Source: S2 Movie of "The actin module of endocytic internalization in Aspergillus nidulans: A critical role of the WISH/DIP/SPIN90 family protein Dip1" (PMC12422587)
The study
The authors use fluorescent reporters of F-actin, live microscopy and mutants to study the actin cytoskeleton of hyphae, the tubular cells that grow by extending at the tip, and the part actin plays in endocytosis.

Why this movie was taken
It is part of the basic description of the actin cytoskeleton and covers a period that includes mitosis, as the on-screen label says. One panel shows a hypha expressing Lifeact-GFP (green, binds F-actin) and the histone HhoA tagged with mChFP (red, chromatin, so it marks nuclei). No mutation or drug treatment is mentioned for this movie. It is a dual-channel 4D (x, y, z, t) acquisition at 0.5 frames per minute, that is, one time point every 2 min. The printed clock is in hours:minutes and runs from 00:00 to 01:20. The file repeats frames, so about 41 of 95 are distinct. No scale bar is visible in the first and last frames.

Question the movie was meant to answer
How is F-actin arranged in the hypha before, during and after nuclear division, and does that arrangement change?

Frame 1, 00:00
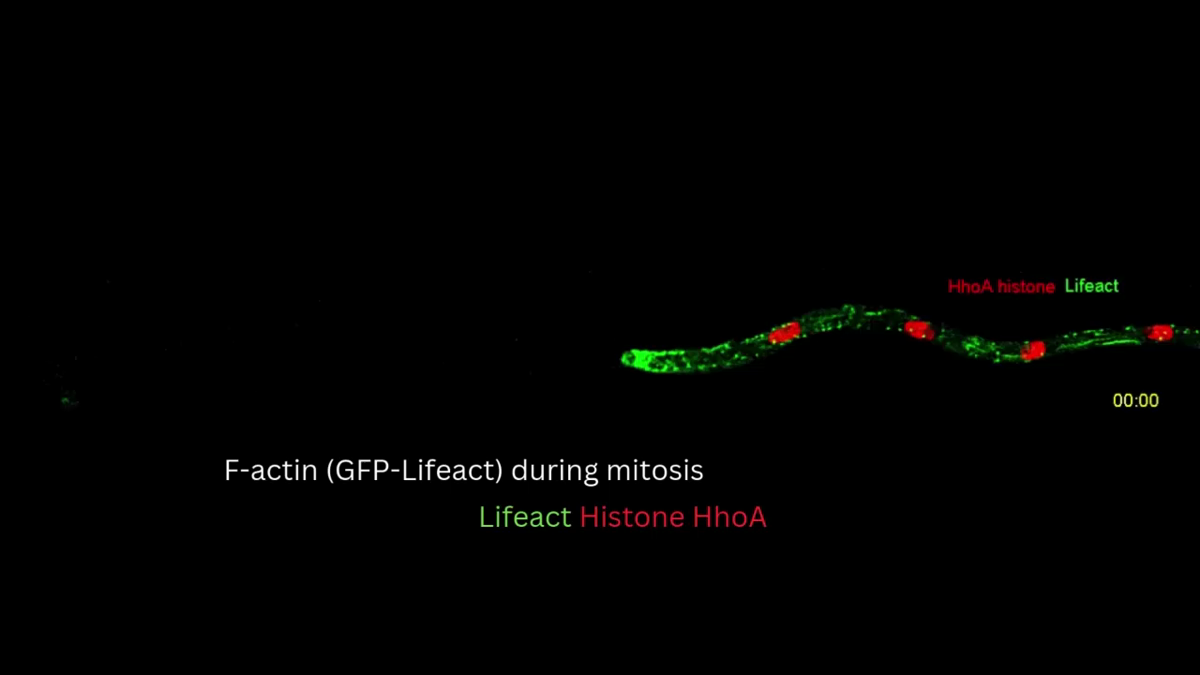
This hypha of *Aspergillus nidulans* is one tubular cell with several nuclei in a shared cytoplasm, and it lengthens only at its tip. From other work, formin-built actin cables guide myosin-V-driven secretory vesicles to the apex. Cortical actin patches power endocytosis, mostly in a collar just behind the apex that retrieves membrane and proteins for recycling. Nuclei in one compartment tend to divide almost together, with the spindle made of microtubules rather than actin, and some divisions are followed by septation through a contractile actin ring. The movie asks whether this actin is rearranged when the nuclei divide.

At the start the hypha looks polarized and ready to grow. Lifeact is strongest at the apex and just behind it, consistent with the tip actin and endocytic collar, though the two are not cleanly separated at this scale. Scattered puncta farther back are probably patches, while long streaks between the nuclei, clearest in the rear, are cables or bundles running along the cell. HhoA marks four well-spaced single nuclei, the first well behind the tip. None shows paired daughter masses, so they are probably in interphase, although early chromatin condensation cannot be excluded. No actin ring crosses the hypha. Growth itself must be judged from later frames, as the tip enters the empty space ahead.

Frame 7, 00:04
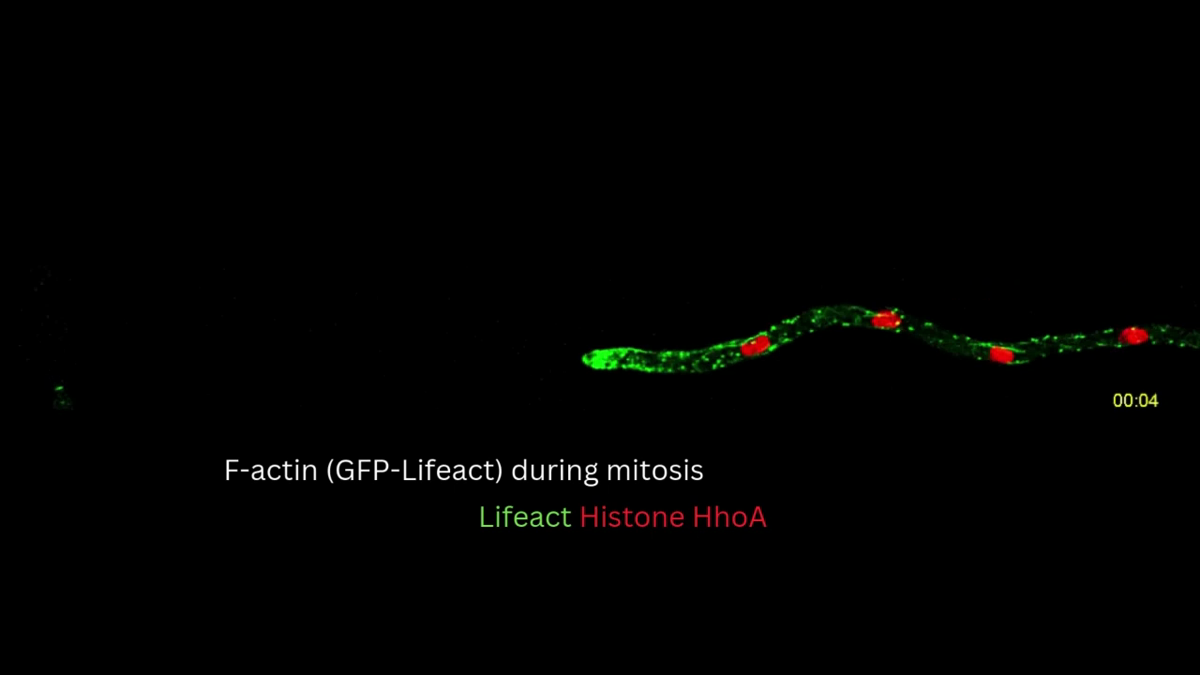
The hypha is growing fast by tip extension. Its apex advances nearly two hyphal widths in 4 min, and the polar actin travels with it. A small Lifeact cap at the extreme apex stays ahead of a dimmer gap and then a dense band, probably the endocytic collar, so tip actin and collar are more separable than I first said. Keeping both at the front while the wall moves forward requires actin to be built continually there and lost behind, probably by patch turnover.

All four nuclei advance along the bends of the tube almost as far as the tip. In *A. nidulans* such migration depends mainly on microtubules and dynein, perhaps helped here by cytoplasmic flow. HhoA still marks single, compact masses, so there is no sign of division.

Behind the collar, the long bundles between the third and fourth nuclei are gone by 00:02, but a similar bundle now lies at and behind the fourth, about two hyphal widths farther from the tip. One bundle probably moved rearward, although disassembly and new assembly could look the same at 2-min sampling. In faster Lifeact movies from the same study, such bundles travel away from the tip as actin "worms" at roughly one hyphal width per minute, which would fit.

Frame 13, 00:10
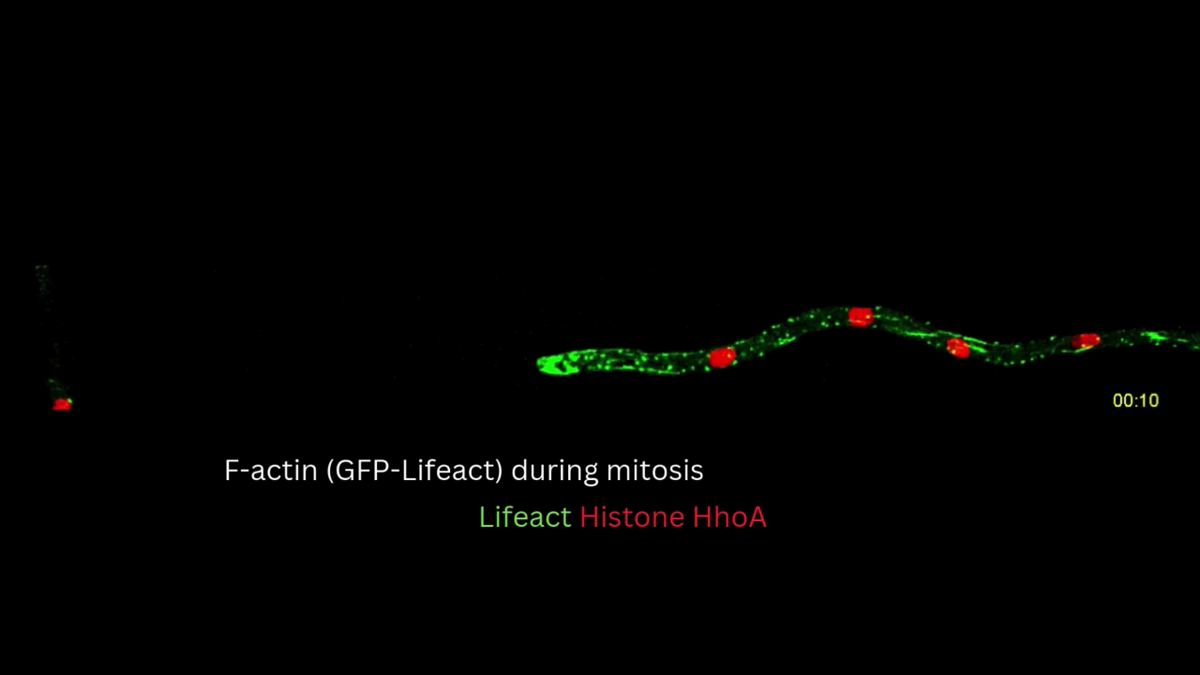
The hypha is still in its interphase-like growing state, extending at a similar pace (about two hyphal widths in 6 min) while its polar actin keeps reorganizing. The apical Lifeact spot, distinct at 00:06 and probably linked to the vesicle supply centre (Spitzenkörper), is faint at 00:08 and merges with the dense actin behind it by 00:10. The cap-to-collar spacing therefore fluctuates, perhaps as patches and filaments turn over unevenly, although 2-min sampling misses individual patch lifetimes.

The strongest actin bundles shift away from the tip between time points: long ones run past the second and third nuclei at 00:06, strong ones lie between the second and third at 00:08, and by 00:10 they reach the third. Another set appears ahead of the second at 00:08. Rearward movement of bundles, repeatedly renewed from the front, explains this better than assembly and loss in place, but single bundles cannot be followed with certainty. Cortical puncta persist throughout.

All four nuclei keep moving tipward, opposite to the bundles, and unequally: the third gains on the second, which suggests each is positioned partly independently rather than simply carried by flow. HhoA still shows single masses, so division is not evident.

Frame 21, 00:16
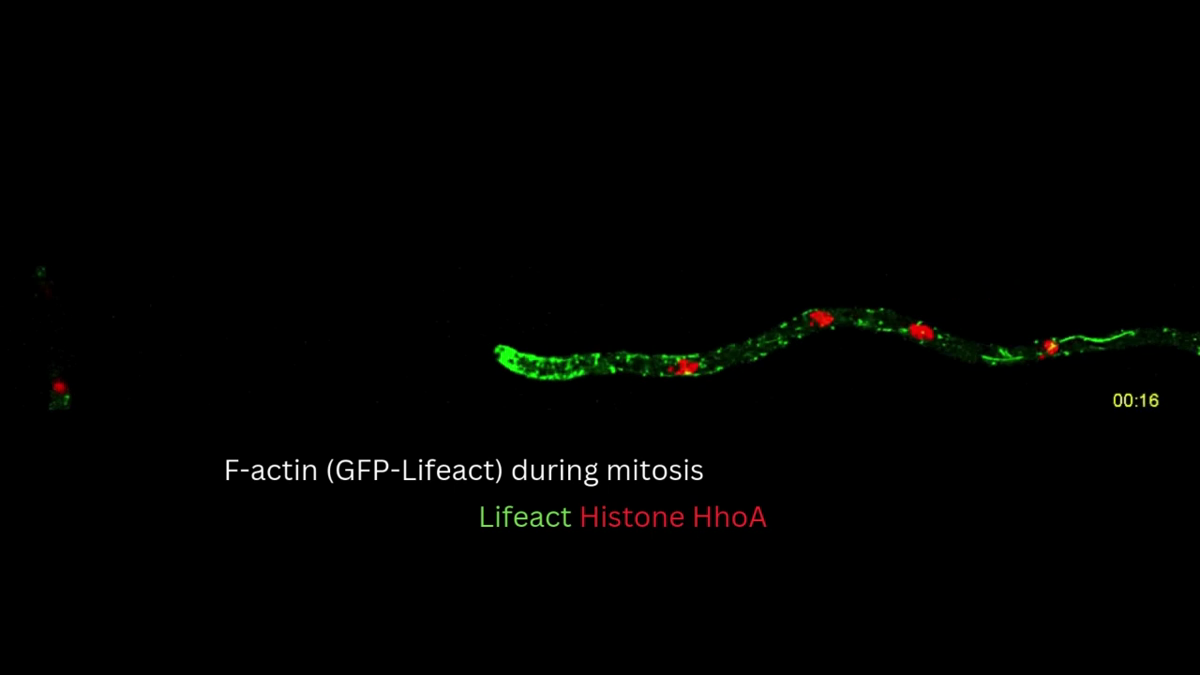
The nuclei may be entering mitosis. HhoA marks smooth, compact masses through 00:14, but by 00:16 the first and fourth nuclei are smaller and ragged, with small chromatin spots beside the main mass, and the second and third are more mildly uneven. Such a change within 2 min in several nuclei fits chromatin condensing, but no daughter pairs are visible, so the next time points must confirm it.

The hypha has not slowed: its tip advances nearly two hyphal widths in 6 min, and all four nuclei keep pace. The tip also turns slightly, probably as the site of vesicle delivery shifts. Dense subapical Lifeact, compact at 00:12, stretches back along both flanks by 00:16, perhaps because more endocytic patches form there; one time point cannot separate this from the earlier fluctuations.

Long actin bundles persist and keep shifting rearward: a thick one lies behind the third nucleus at 00:12, reaches the fourth at 00:14, and at 00:16 a long one lies behind the fourth. Each step is two to three hyphal widths, as expected for one bundle moving away from the tip while the nuclei move toward it. Possible mitotic entry has therefore neither abolished such bundles nor visibly stopped their movement.

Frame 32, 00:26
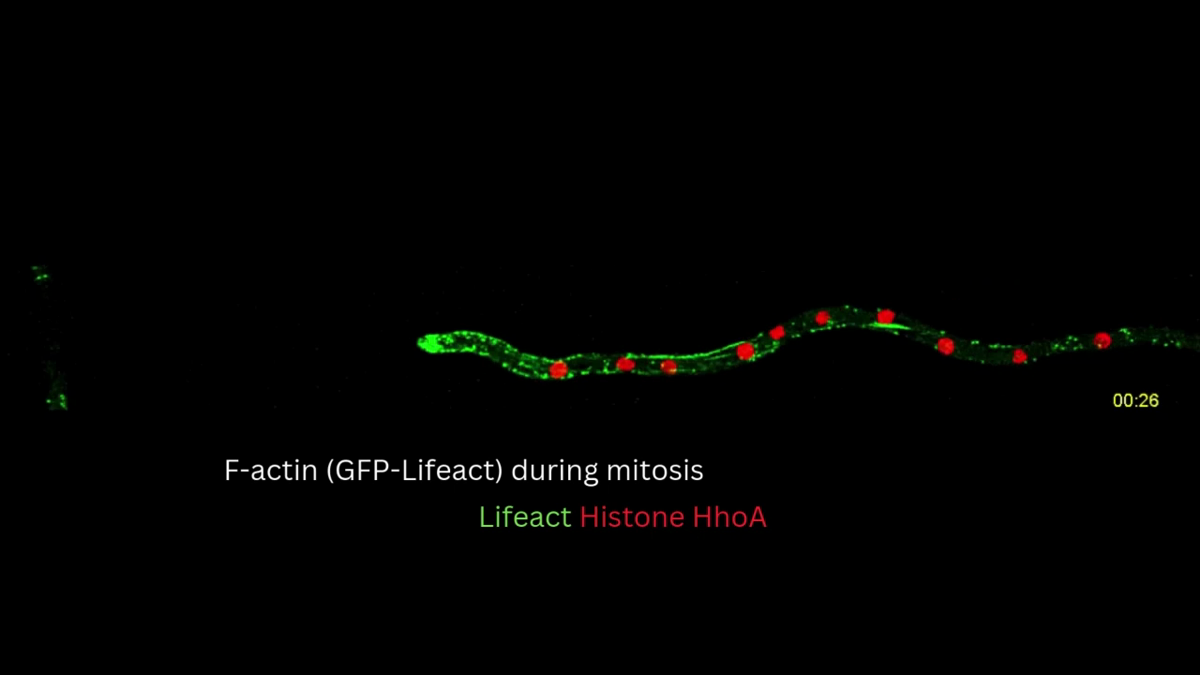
The nuclei have completed an almost synchronous division, confirming that the ragged chromatin at 00:16 marked mitosis. By 00:18 HhoA shows small, dense masses that pair up around the four former nuclei, with probable sisters already two to four hyphal widths apart, so chromosome segregation took under about 2 min. By 00:22 to 00:26 the daughters are rounder and larger, as expected when chromatin decondenses in early G1. They spread unevenly: the leading daughter runs toward the tip until 00:22, then stalls while the apex advances, probably as microtubule-based forces reposition it. Daughters of a nucleus farther back also enter view.

Tip extension never stops, adding roughly three hyphal widths in 10 min, and patches and dense subapical Lifeact persist, so neither is visibly dismantled by mitosis.

Long actin bundles also persist through segregation. The one behind the fourth nucleus at 00:16 is probably the curl-ended bundle still farther back at 00:18, between newly separated daughters, and another trails a daughter nearby at 00:20. A small loop between two nuclei at 00:20 is gone by 00:22, so it is not a lasting septal ring. Long parallel bundles then build among the front nuclei through 00:26, perhaps a post-mitotic shift or a prelude to septation, though such bundles also came and went before division.

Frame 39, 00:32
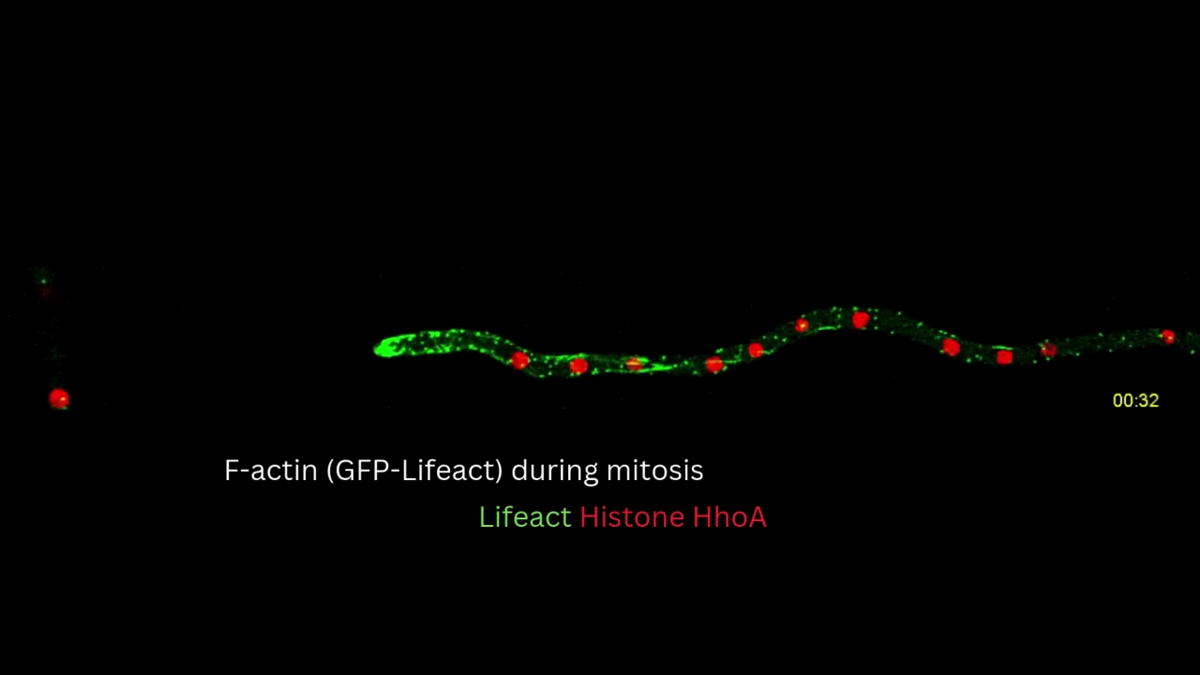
The hypha is in post-mitotic growth and its actin bundles keep changing place. The long parallel bundles among the front nuclei have left that region by 00:28, when a dense bundle lies farther back along the fifth and sixth nuclei. Rearward movement of at least part of the array is likely, so it was not a stable post-mitotic structure. Lifeact then marks a bundle just ahead of the fourth nucleus at 00:30 and a tapered one between the third and fourth at 00:32. These lie successively nearer the tip, so they are either new bundles or one moving the other way; actin worms in this species are reported to travel in both directions. In *Neurospora*, an actin tangle precedes the septal ring (PMC4011870), but no ring crosses the hypha here.

The tip advances nearly two hyphal widths. Its dense collar sits behind a dim apex at 00:28, then reaches close to the apex and trails along the flanks by 00:32, as patches probably assemble and disassemble unevenly.

The leading daughter, stalled earlier, now nearly keeps pace with the tip, and the next three follow. Farther back, the seventh and eighth move tipward, then partly or fully back, arguing against uniform flow and for local, probably microtubule-based positioning.

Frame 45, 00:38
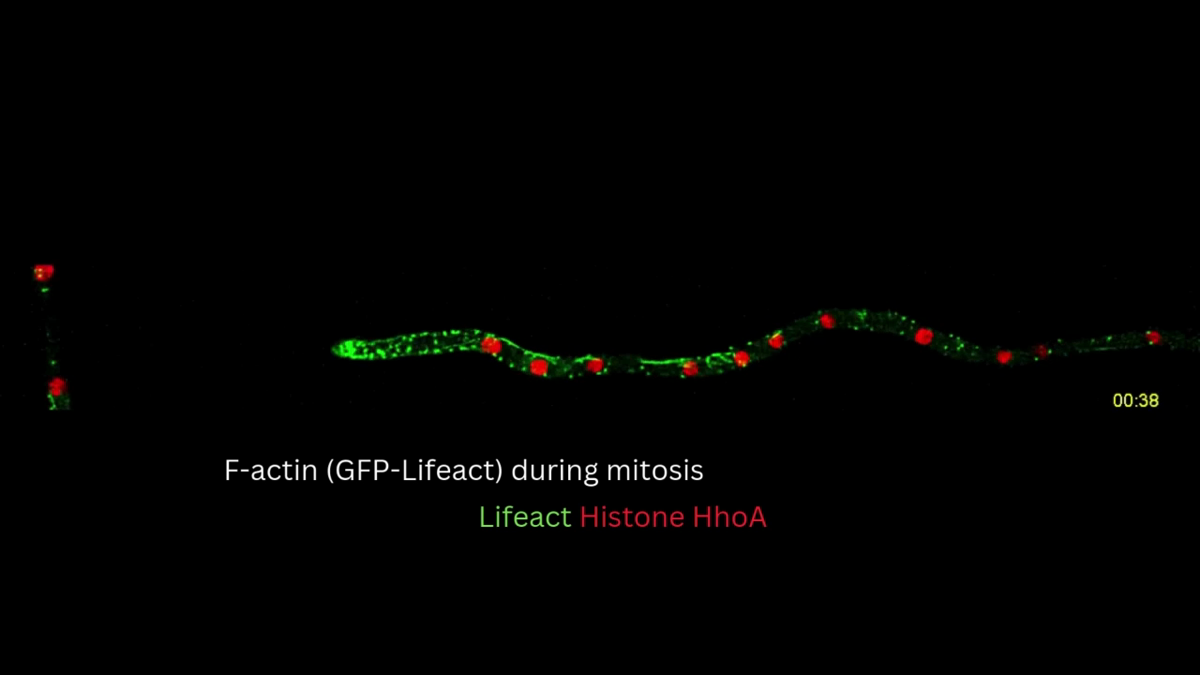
The hypha remains in post-mitotic growth, with its tip advancing almost two hyphal widths in 6 min and HhoA still marking single, rounded nuclei. Its endocytic collar keeps reforming behind the moving apex: dense Lifeact draws back into a compact band by 00:34, loosens into clumps along the flanks at 00:36, then thickens again by 00:38. The nearly continuous flank trails have meanwhile broken into discrete puncta reaching back to the first nucleus. That supports the trails being largely crowded patches, probably left behind as the collar advances and then disassembled.

The second and third nuclei match the tip, but the first and fourth lag, widening the space ahead of each, while the ninth makes no net progress. Positioning thus remains individual.

Long bundles are now at their sparsest. Parallel bundles lie between the third and fourth nuclei at 00:34, little but a short fork near the fifth and a strand near the third remains at 00:36, and by 00:38 a flank bundle has returned to the gap, beside a mesh between the fourth and fifth. A fresh bundle moving in from nearer the tip or assembly in place could refill the gap. No ring has formed, so nothing marks this as a septal site.

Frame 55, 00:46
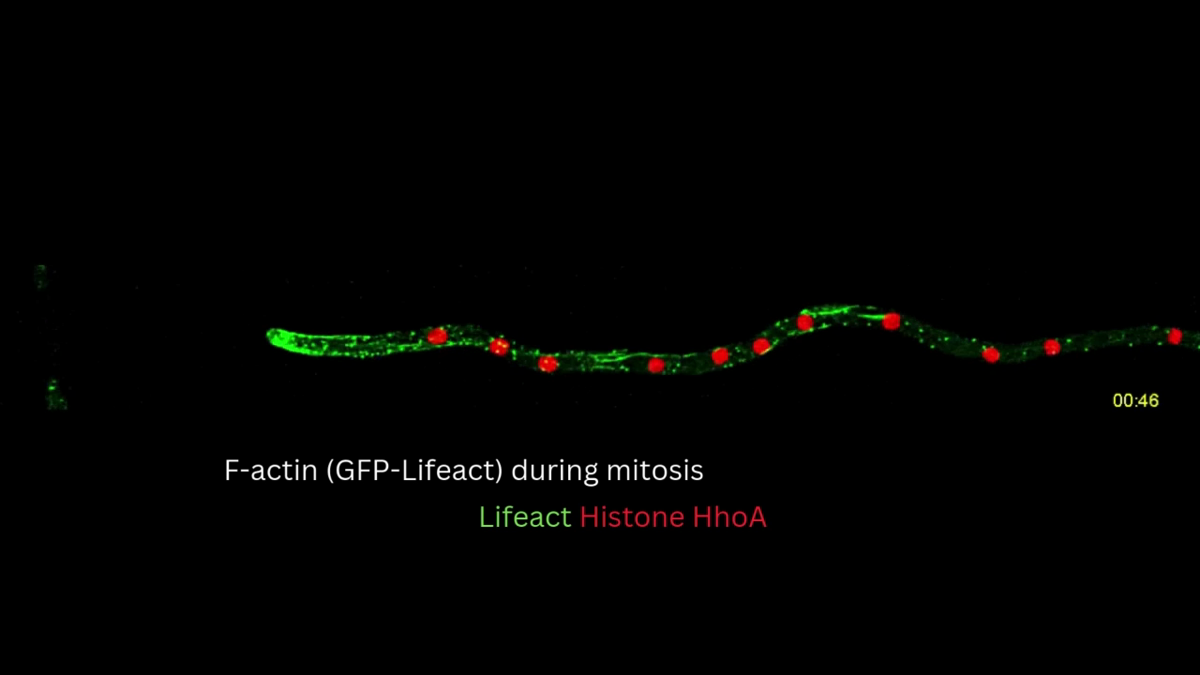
The hypha is still in its post-mitotic growth phase: HhoA marks single, rounded nuclei, and the tip adds nearly three hyphal widths in 8 min with its actin intact. An apical Lifeact spot stands clear of the paired collar flanks at 00:40, the gap fills by 00:42, the collar compacts at 00:44, and by 00:46 dense actin reaches the apex and trails along both sides. This is the earlier fluctuation again, probably uneven patch and filament turnover.

The strongest bundle shifts steadily away from the tip: along the fourth and fifth nuclei at 00:40, near the fifth and sixth at 00:42, up to the seventh at 00:44, then between the seventh and eighth at 00:46. It covers roughly one hyphal width per minute, about the speed of the rearward actin worms filmed in other hyphae of this study, so a single travelling bundle is the simplest reading, though filaments could also be added at its rear and lost at its front. A bundle that passes several nuclei does not mark a septal site, and no ring forms.

The first nucleus lags the tip slightly, while the fourth and fifth slip back at 00:44 before advancing again, consistent with local, probably microtubule-based positioning.

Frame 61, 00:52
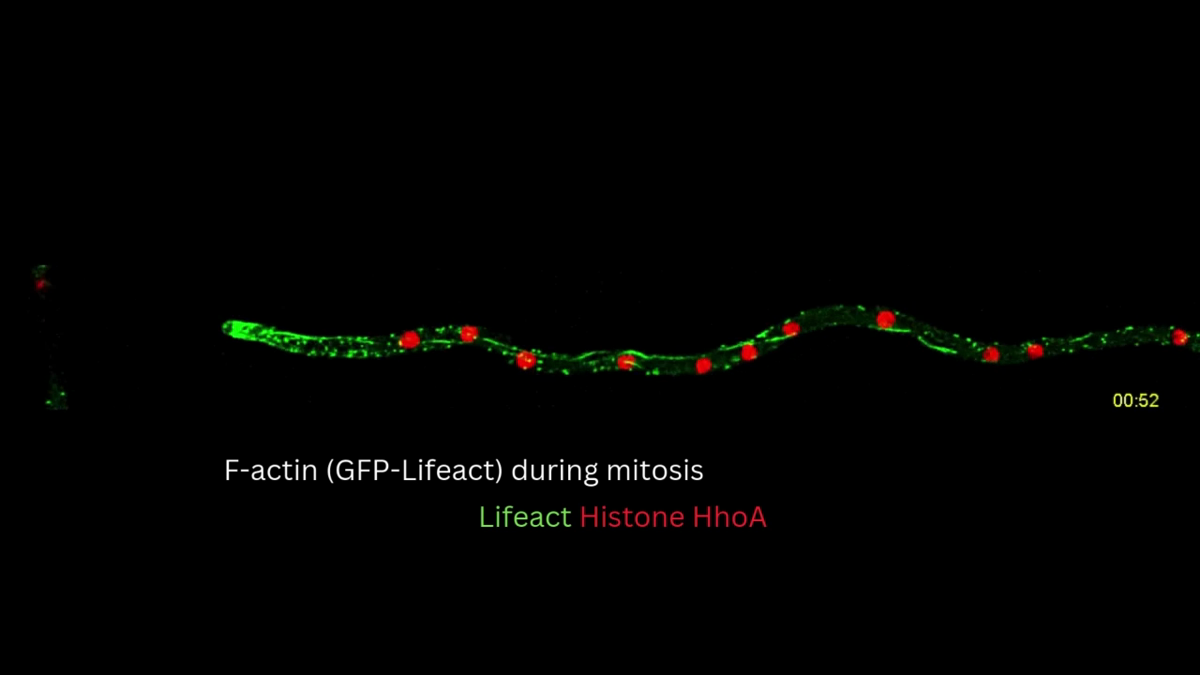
The hypha remains in post-mitotic growth, extending about two hyphal widths in 6 min while several actin bundles move through its rear at once. The bundle that had reached the eighth nucleus continues away from the tip, lying at and behind that nucleus at 00:48 and partway to the ninth at 00:50. Behind it, a second group follows: strands around the fourth and fifth at 00:48 give way to bundles between the sixth and eighth at 00:50. A new long strand appears from the third to the fourth at 00:50 and arches past the fourth by 00:52. Successive bundles entering from nearer the tip and drifting rearward explain this better than unrelated local assembly, although gaps of 2 min leave individual matches uncertain. No ring forms.

The collar shortens behind a dim apex at 00:50, then lengthens again. Thin continuous strands trail behind it at 00:50 and 00:52, so the flank trails I called mostly crowded patches also include cables, possible tracks for vesicle delivery.

The leading nuclei lag the tip while the eleventh drifts slightly backward, again fitting individual positioning. Several nuclei look small and faint at 00:50 but recover by 00:52 without pairing, probably a focus change rather than mitosis.

